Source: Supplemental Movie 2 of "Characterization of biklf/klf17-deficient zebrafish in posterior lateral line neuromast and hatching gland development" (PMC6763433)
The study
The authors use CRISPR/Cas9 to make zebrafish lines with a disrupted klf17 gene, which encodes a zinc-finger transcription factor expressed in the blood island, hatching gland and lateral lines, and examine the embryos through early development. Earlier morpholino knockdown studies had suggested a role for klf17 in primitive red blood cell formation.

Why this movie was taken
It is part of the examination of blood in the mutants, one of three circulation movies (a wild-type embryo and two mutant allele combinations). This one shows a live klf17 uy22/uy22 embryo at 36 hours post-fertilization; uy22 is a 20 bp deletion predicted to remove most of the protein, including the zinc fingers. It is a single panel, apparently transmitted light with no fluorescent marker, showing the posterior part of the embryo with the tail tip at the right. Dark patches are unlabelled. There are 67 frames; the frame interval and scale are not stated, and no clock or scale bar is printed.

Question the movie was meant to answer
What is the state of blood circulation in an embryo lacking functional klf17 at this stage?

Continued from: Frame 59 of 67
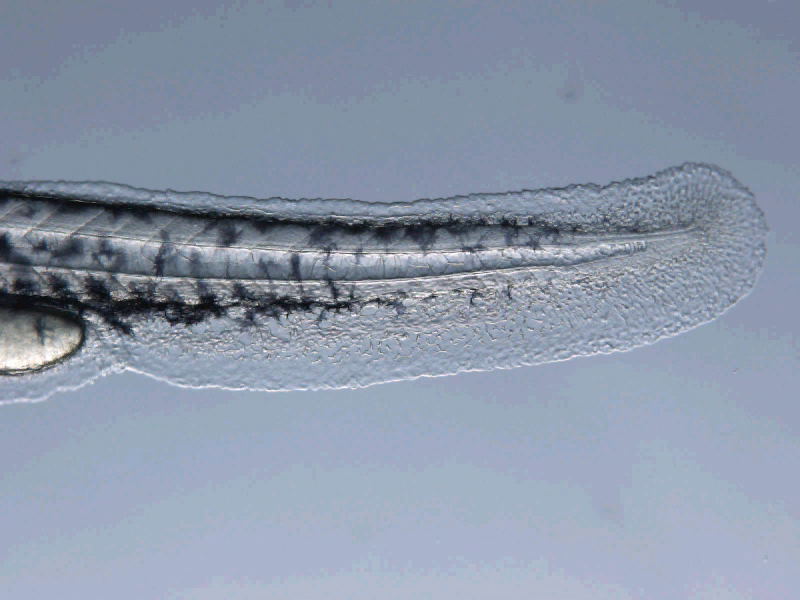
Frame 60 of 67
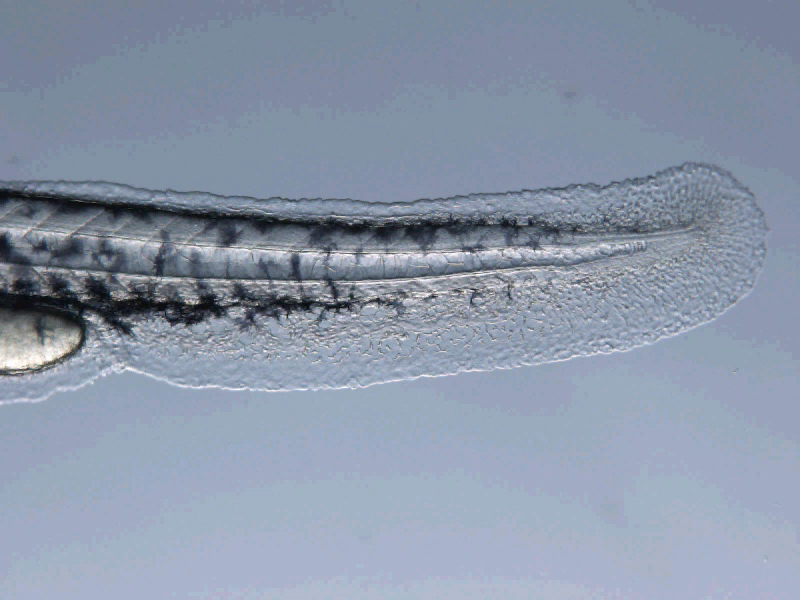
The arterial surge is under way: cells beneath the notochord move toward the tail by about two artery widths in this single step, twice the distance of the slow phase just before. The venous channel below the melanophores exchanges its cells at the same time, though one pair of frames does not give its direction.

The branched fin mesenchyme, notochord cell borders, melanophores and smooth ovals keep their shapes and places, so the heart and not muscle is moving the blood. The artery stays filled at high speed, as expected if the red cell supply is ample without intact Klf17.

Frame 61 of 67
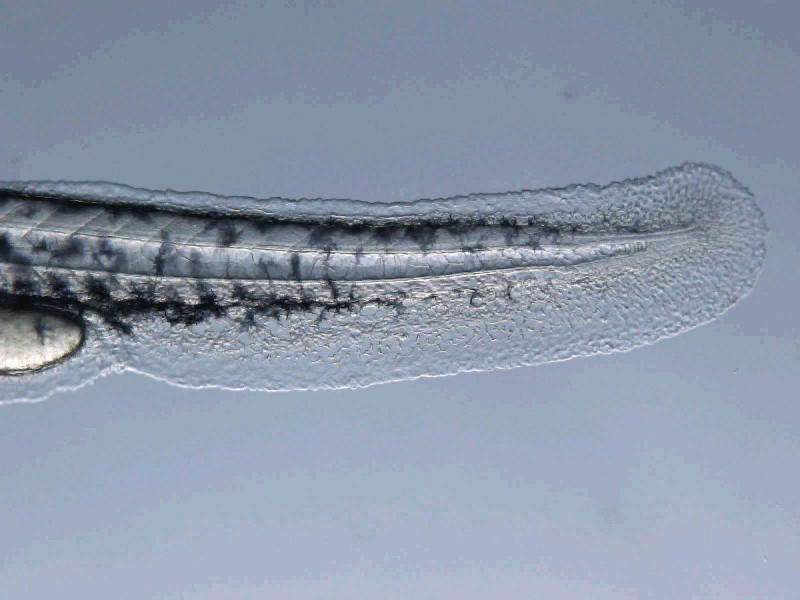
The arterial surge holds through this step, with cells beneath the notochord again moving about two artery widths toward the tail. The notochord cells, pigment branches and smooth ovals keep their outlines.

The moving cells also mark where the vessels lie. A narrow artery follows the underside of the notochord, and the main venous channel runs below the melanophore stripe, with branched fin mesenchyme starting beyond its ventral edge. The stripe therefore lies between outflow and return over much of this region. The coarse tissue immediately beneath it changes far less than the channel does, so the ovals there are probably islands or unperfused spaces in the plexus.

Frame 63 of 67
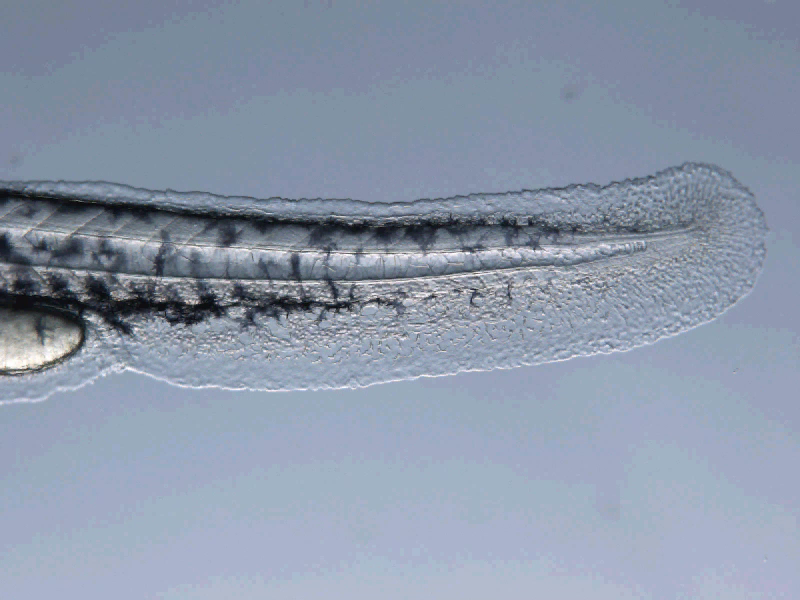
Arterial flow in this mutant decelerates over these two steps. Cells beneath the notochord still travel toward the tail, first by about one and a half artery widths and then by about one, as the beat moves into its slow phase. The part of the artery nearer the trunk slows first.

Cells in the ventral channel continue to be replaced. The notochord cell borders, pigment branches and smooth ovals keep their outlines, so there is no twitch or visible change in vessel shape. The fall in speed follows the same course as earlier beats, which is a sign of steady heart function and not of obstruction.

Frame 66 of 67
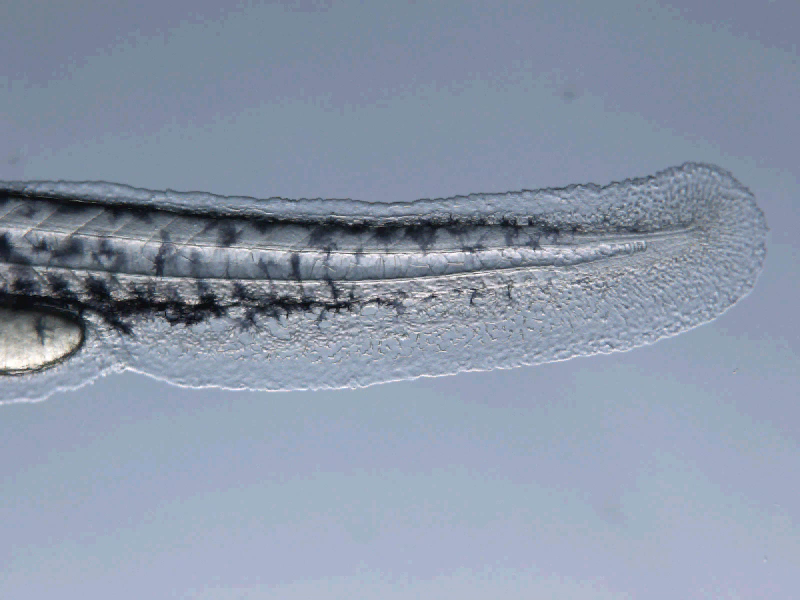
Another heartbeat drives blood through this mutant's tail: arterial cells move about one artery width in the first step and then about two in each of the next two. The notochord cells, pigment branches and smooth ovals keep their places, and venous cells below the melanophores are exchanged throughout.

Near the end of the movie, what it establishes is substantial. An embryo without intact Klf17 has open, cell-filled caudal vessels, a regular pulse, tailward arterial flow and headward return, with no visible bleed or growing pool of cells. The wild-type embryo of the same study looks alike in these respects, with arterial cells covering similar distances per frame in a similar rhythm. With one embryo for each and no cell count, a mild anaemia could still be missed.

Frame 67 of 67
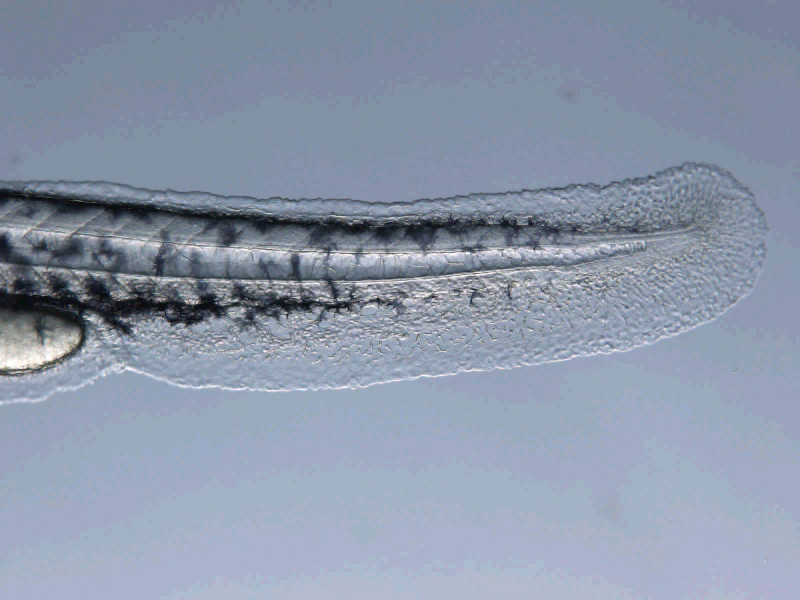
The mutant tail ends the movie with its circulation running: arterial cells advance by about one artery width in this last step, dropping from the surge into another slow phase, while the venous channel still exchanges its cells. The notochord cells, pigment branches and fin mesenchyme keep their places.

Flow here shows that intact Klf17 is dispensable for making circulating primitive blood cells, not that it has no role in the lineage. Klf1 is the likely partner: klf1 and klf17 single mutants have normal numbers of primitive erythroid cells at two days, whereas the double mutant has fewer, with larger nuclei and less haemoglobin (PMC10415360). Stable mutants can also compensate in ways that acute morpholino knockdown does not (PMC8036752). Detecting a subtler defect in this embryo would need red cell counts, haemoglobin staining and globin expression compared with wild-type siblings.

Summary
In zebrafish generally, primitive erythrocytes from the intermediate cell mass enter circulation at about 24 hours. The heart drives them along the caudal artery beneath the notochord, and they return through the caudal vein. This 36-hour mutant was filmed to see whether that circuit carries cells without functional Klf17.

It does. From the first frames to the last, a dense stream of cells runs tailward in the artery just beneath the notochord, turns near the last ventral melanophores, well short of the notochord tip, and returns headward, mainly through a broad winding channel below the melanophore stripe. Arterial cells alternate between about one and about two artery widths per frame, repeating every five to six frames, so the movie spans roughly eleven or twelve heartbeats. Flow slows between beats but does not stop or reverse. The notochord, muscle, melanophores and fin mesenchyme stay fixed, with no twitch, visible bleed or growing pool of cells. The frame interval is unstated; at heart rates of two to a little over three per second, reported for embryos near this age (PMC2664803, PMC7005164), the clip would last only about four to six seconds.

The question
The movie answers the question: circulation is present, pulsatile and cell-rich in an embryo lacking functional Klf17. Frames 4–8 show the arterial slowing, a new surge and the opposite venous stream, and frames 16–25 and 40–48 repeat the cycle. The paper's wild-type embryo shows the same directions, nearly the same mean arterial displacement per frame and a pulse of about six frames; actual speeds cannot be compared because timing is unstated. The uy22/uy23 mutant also circulates. This argues against a strict requirement for Klf17 in making circulating primitive red cells, and fits later work in which only combined loss of klf1 and klf17 lowered their number (PMC10415360). That the moving cells are mostly erythrocytes is inferred, not shown by a marker. Cell number, haemoglobin and maturation were not measured, so a mild defect is not excluded.

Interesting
First, the two mutant embryos return most of their blood through one winding ventral channel toward the yolk extension, whereas the wild-type embryo uses several parallel branches there. In zebrafish, the plexus normally simplifies toward its most ventral branch by 48 hours (PMC10706262), so slight differences in age or focus could explain this. With one embryo of each genotype I am not confident of a mutant effect. An endothelial reporter in staged siblings would test it.

Second, several smooth islands in the plexus are encircled by moving cells and never crossed, so they are gaps between perfused channels; similar islands occur in the wild type. Ovals closer to the melanophore stripe lie in tissue with little movement and could be unperfused. Dye angiography would separate these.

Third, branched cells extend well into the ventral fin fold but look sparser in the dorsal fold over the trunk-side tail. The wild-type embryo shows a similar pattern, so if they are fin mesenchyme, they probably spread earlier in the ventral fold and this is not a mutant effect. A mesenchymal reporter would show their origin and timing.

